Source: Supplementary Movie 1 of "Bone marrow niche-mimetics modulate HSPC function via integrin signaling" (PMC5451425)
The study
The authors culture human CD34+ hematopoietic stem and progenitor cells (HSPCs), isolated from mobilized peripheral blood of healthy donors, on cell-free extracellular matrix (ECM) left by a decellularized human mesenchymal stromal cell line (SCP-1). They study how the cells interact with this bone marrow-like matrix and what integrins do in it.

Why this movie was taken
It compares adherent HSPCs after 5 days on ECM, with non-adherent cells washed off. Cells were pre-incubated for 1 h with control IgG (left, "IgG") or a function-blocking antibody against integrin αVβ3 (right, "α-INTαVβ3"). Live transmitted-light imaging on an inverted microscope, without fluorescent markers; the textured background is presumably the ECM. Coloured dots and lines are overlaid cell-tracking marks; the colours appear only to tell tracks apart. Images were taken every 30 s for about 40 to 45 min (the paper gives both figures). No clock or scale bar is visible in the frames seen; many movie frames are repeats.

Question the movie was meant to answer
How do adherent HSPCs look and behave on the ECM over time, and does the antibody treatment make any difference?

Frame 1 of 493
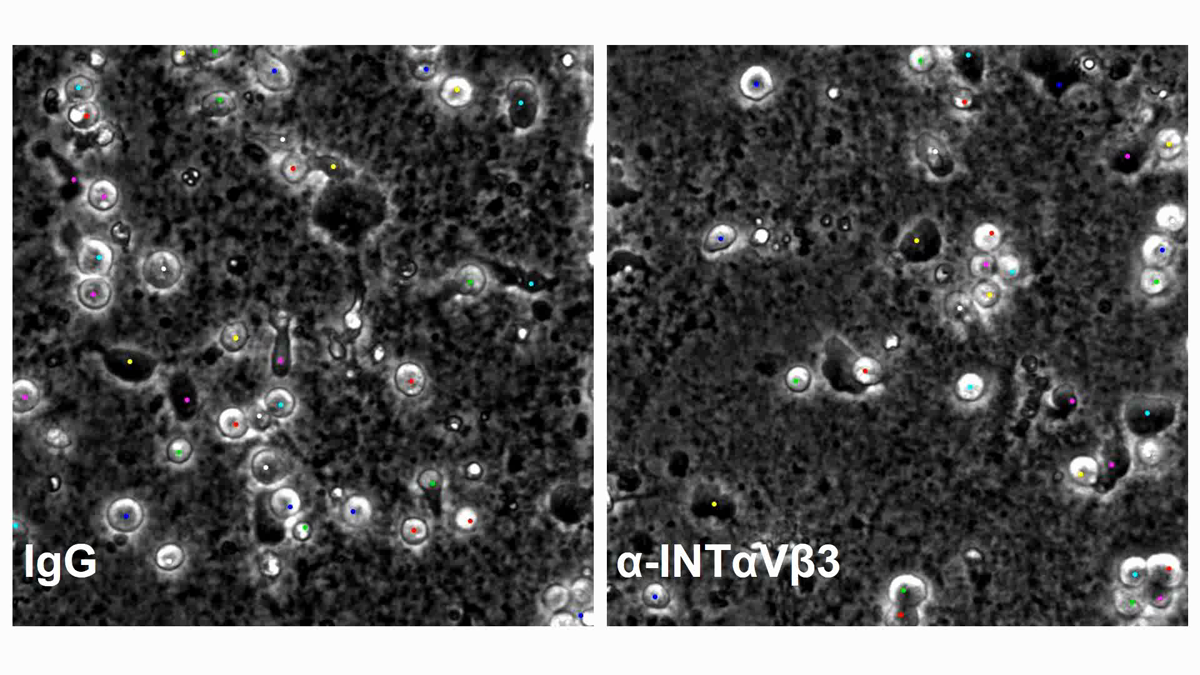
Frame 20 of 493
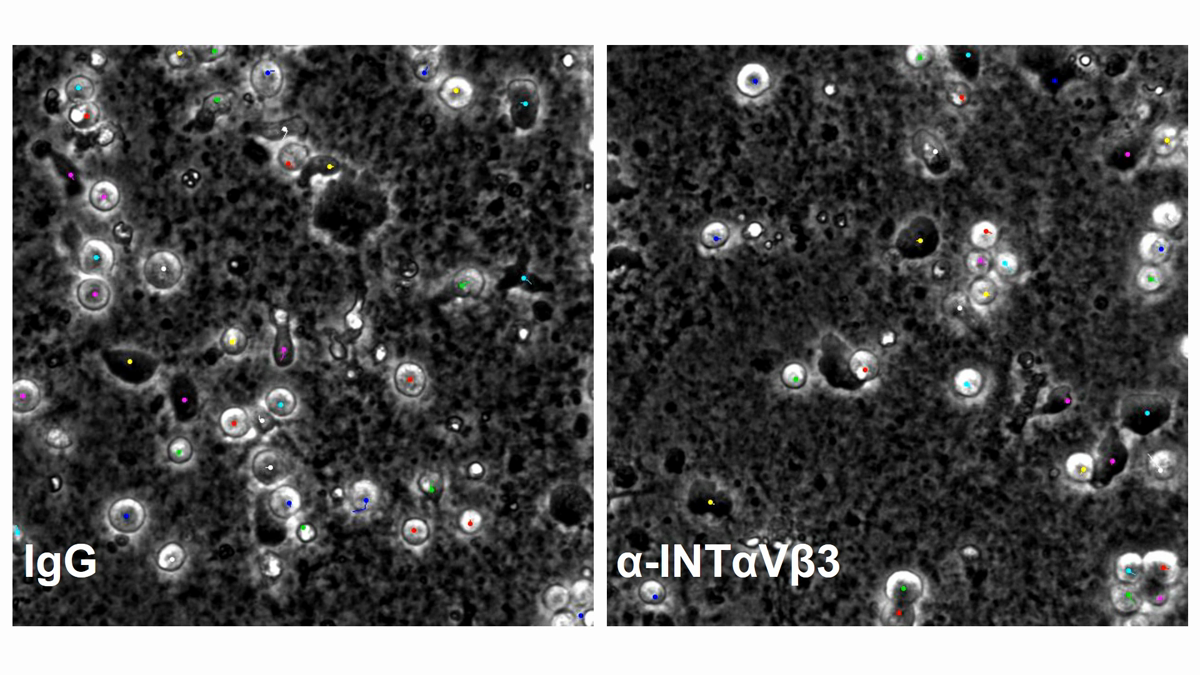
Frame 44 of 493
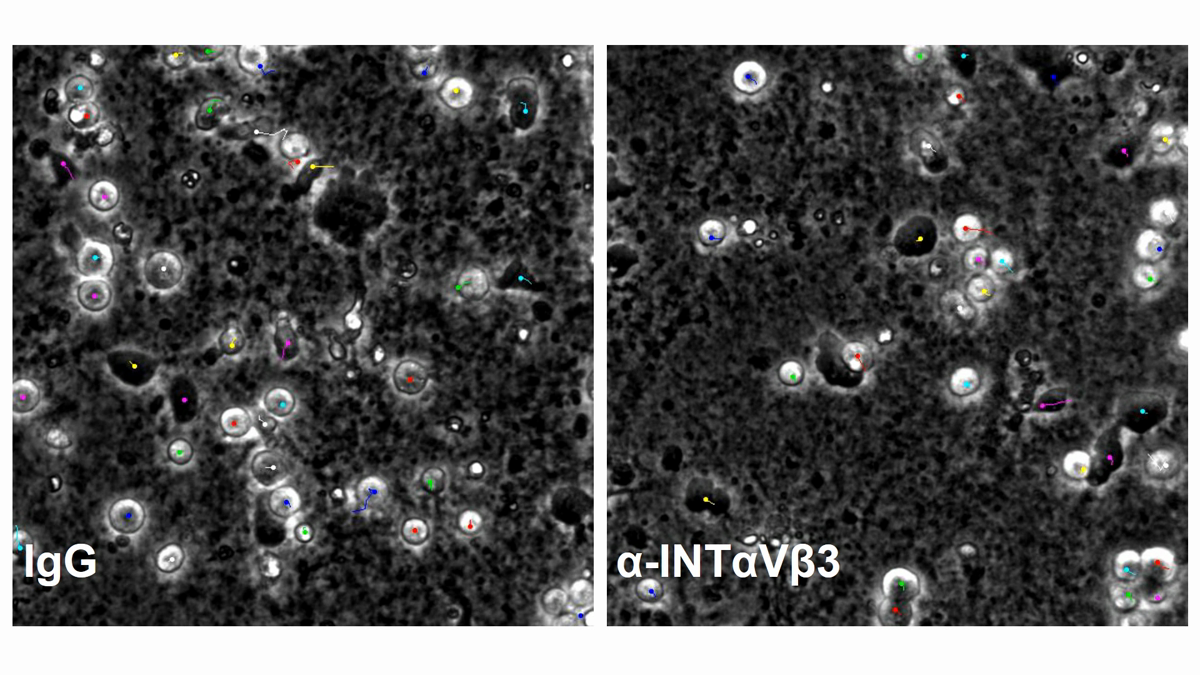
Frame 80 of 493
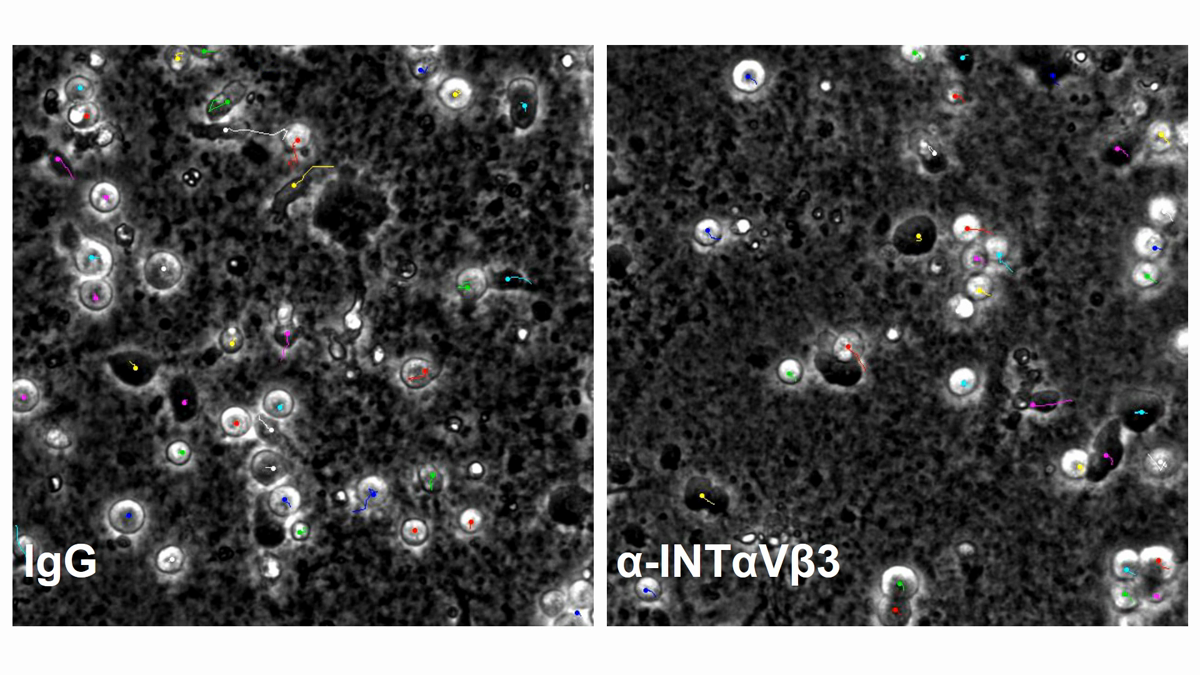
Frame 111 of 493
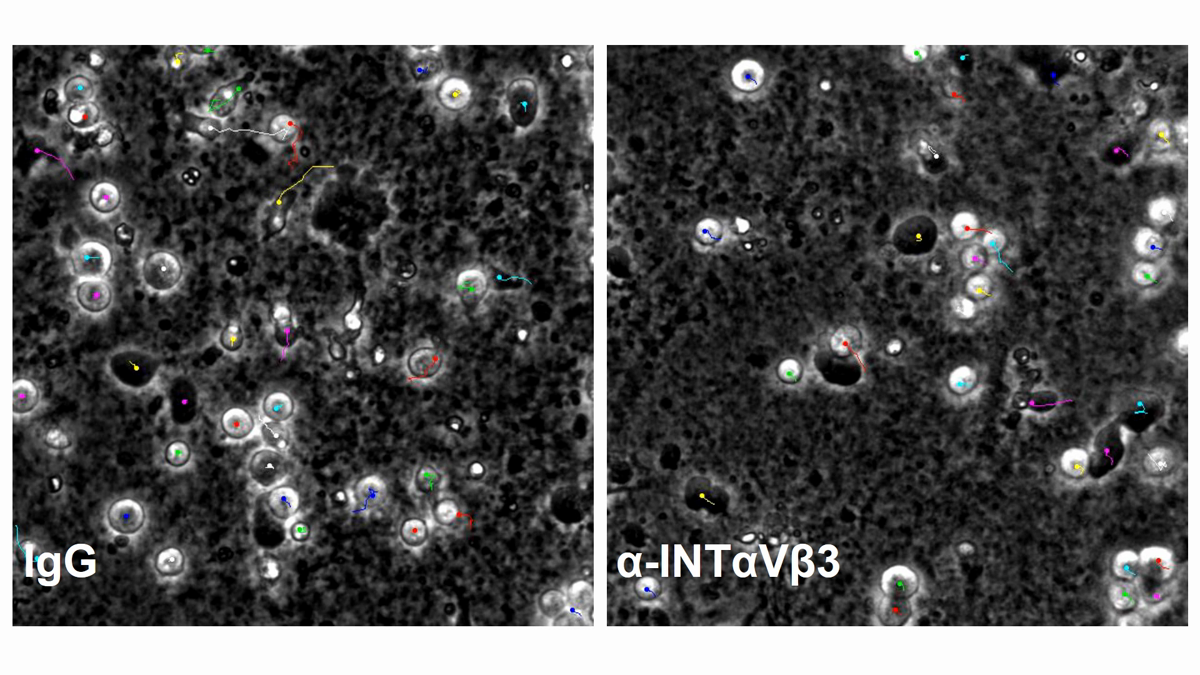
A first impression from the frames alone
Dark and bright states may be cells entering and leaving the matrix sheet, not only flattening and rounding. Seen: the same cells switch contrast. The second passing cell is a clear round cell to about frame 305, becomes pale with its outline merging into the background (319-361), brightens near 444 and pales again by 472. The formerly forked cell goes from dark to bright (111-195), and a low dark cell emerges from a refractile group (from about 347). Established knowledge: in co-culture with living stromal cells, phase-dark HSPCs lie beneath the stromal layer and phase-bright ones on top. Inference: on cell-free matrix, some dark or pale cells may dive into or under the deposited sheet and later surface. If so, αVβ3 blockade could alter burrowing rather than surface crawling. Simple spreading and rounding remains the default reading.

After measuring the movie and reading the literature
Dark-to-bright blood stem cells: rounding up, burrowing unproven
In one movie of blood progenitor cells on a cell-free matrix, three stretched, dark or pale cells became round and brighter as they stopped, a shape switch the paper already describes; whether any of them went under the matrix cannot be seen, and nothing clearly suggests it.

The test that would settle this, cell height against a labelled matrix, cannot be run on one unlabelled focal plane. What follows concerns what is seen; the mechanism is inferred.

Progenitors that crawl must spread, and when they stop they round up. In phase imaging a spread cell is dark and a tall round one bright. The first reader asked whether some dark-bright switches are instead cells slipping into the deposited sheet.

Of five IgG cells cited, three change as described. The field is steady. The forked cell's tip retracts by about three quarters of its total by frame 98, whereas most brightening (87 to 142) comes later. The yellow crawler goes from about 3300 px at mean 44 to 1100 px at 118 (halo included). The white crawler becomes round but only grey with a bright rim. Two of five do not hold: the 'second passing cell' stays visible and blurs only at a neighbour, and the corner cell stays dark. In the blocked field bright cells overlap separate dark ones.

Speckles around the yellow crawler show no net outward motion (-0.33 to +0.30 px), although 2-3 px shifts are detected elsewhere. Texture on the red cell's path is unchanged (0.82-0.96), though that cell is not a confirmed switcher.

Several results go against a simple reading. Texture on the yellow path is altered after it leaves (mostly 0.5-0.8 against 0.87-0.98 beside it). The yellow cell has a bright spot while still elongated, and its area first rises along with brightness. Two cells, cyan2 and red6, change brightness while hardly moving. An automatic test of area against brightness failed because its outlines were wrong, so shape and brightness are linked in three cells only, partly by eye.

The source paper describes flattened migrating and spherical resting cells and switching between them (Fig. 5b), a matrix about 1 µm high, and an unchanged proportion of shapes under blockade. Its cartoons place fibres around cell bases, but no figure opened labels the matrix. Migration beneath living feeders is an established assay (PMC8278708), and does not transfer automatically to a thin cell-free film.

I conclude that rounding best explains the three switches (about 80%). Entry under the matrix is not excluded but has little support (about 5%). Nothing here tests an effect of αVβ3 blockade on burrowing.

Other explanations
(a) Cells enter or pass under the sheet and resurface, about 5%. FOR: altered texture behind 1 of 1 dark crawler tested (yellow); the paper's cartoons draw fibres around the bases of attached cells (Figs 1a, 3b, 3c); HSPCs migrate beneath living feeders (PMC8278708). AGAINST: ~1 µm matrix; no net outward push in 1 of 1 crawler tested. A thin cell under a compliant sheet could push too little to detect.
(b) Surface crawling that pulls on the matrix or leaves material, together with rounding: compatible with the best explanation and an equally good account of the altered track. Untested.
(c) Contact with or climbing over a neighbour explains the second passer's blur, about 70% for that episode. FOR: confined to f317-341 at the green cell. AGAINST: no z information.
(d) Local changes of height or focus, or internal refractile content, without rounding, about 10%. FOR: cyan2, red6, and the bright spot in the still elongated yellow cell. AGAINST: the confirmed switchers also change outline.
(e) Global focus or exposure change, under 3% in the IgG field; a real concern in the blocked field.
(f) Death or lysis, about 3%; no viability marker.

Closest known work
Nearest: PMC5451425 (source, opened): same matrix and movie; reports the elongated/spherical switch of single cells (Fig. 5b). Left as new: only descriptive numbers for three cells and an altered texture behind one crawler; the burrowing idea itself remains untested.
PMC4620509 (opened in passages): human HSPCs moving on the surface of living MSCs, with spherical non-migrating and elongated migrating forms. Same shape classes; living feeders.
PMC8278708 (opened in passages): cobblestone areas scored by cells migrating beneath a living MS-5 layer. Same under-layer idea; living stroma, day 14, no reversible switching.
PMC4769778 (opened in passages): HSPC expansion on acellular stromal matrix with AFM thickness; nothing on cells beneath the matrix in what I read.
PMC4709770 (opened by keyword, no match; abstract): HSPCs did not migrate into MSC spheroids.
Jing et al. 2010, cited by the source, was not found by search and not read.

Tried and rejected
Global drift, focus and exposure as the cause in the IgG field: rejected. Outward push of matrix around the yellow crawler: none in net, one cell, 8-17 accepted blocks per frame. Texture seen through a cell: not diagnostic in transmitted light, since optical path adds up either way (inference), so not used. Automatic outlines for area against brightness in 10 IgG tracks: failed on inspection, outlines cut across bright caps, results not used; replaced by reading shapes on enlarged grids for the three switchers. Automatic dot tracking lost the yellow crawler and did not include white tracks; positions were read by hand. Switch rates between IgG and blockade were not compared: three switchers, and a changing background in the blocked panel, so the suggested effect of αVβ3 blockade on burrowing is untested.

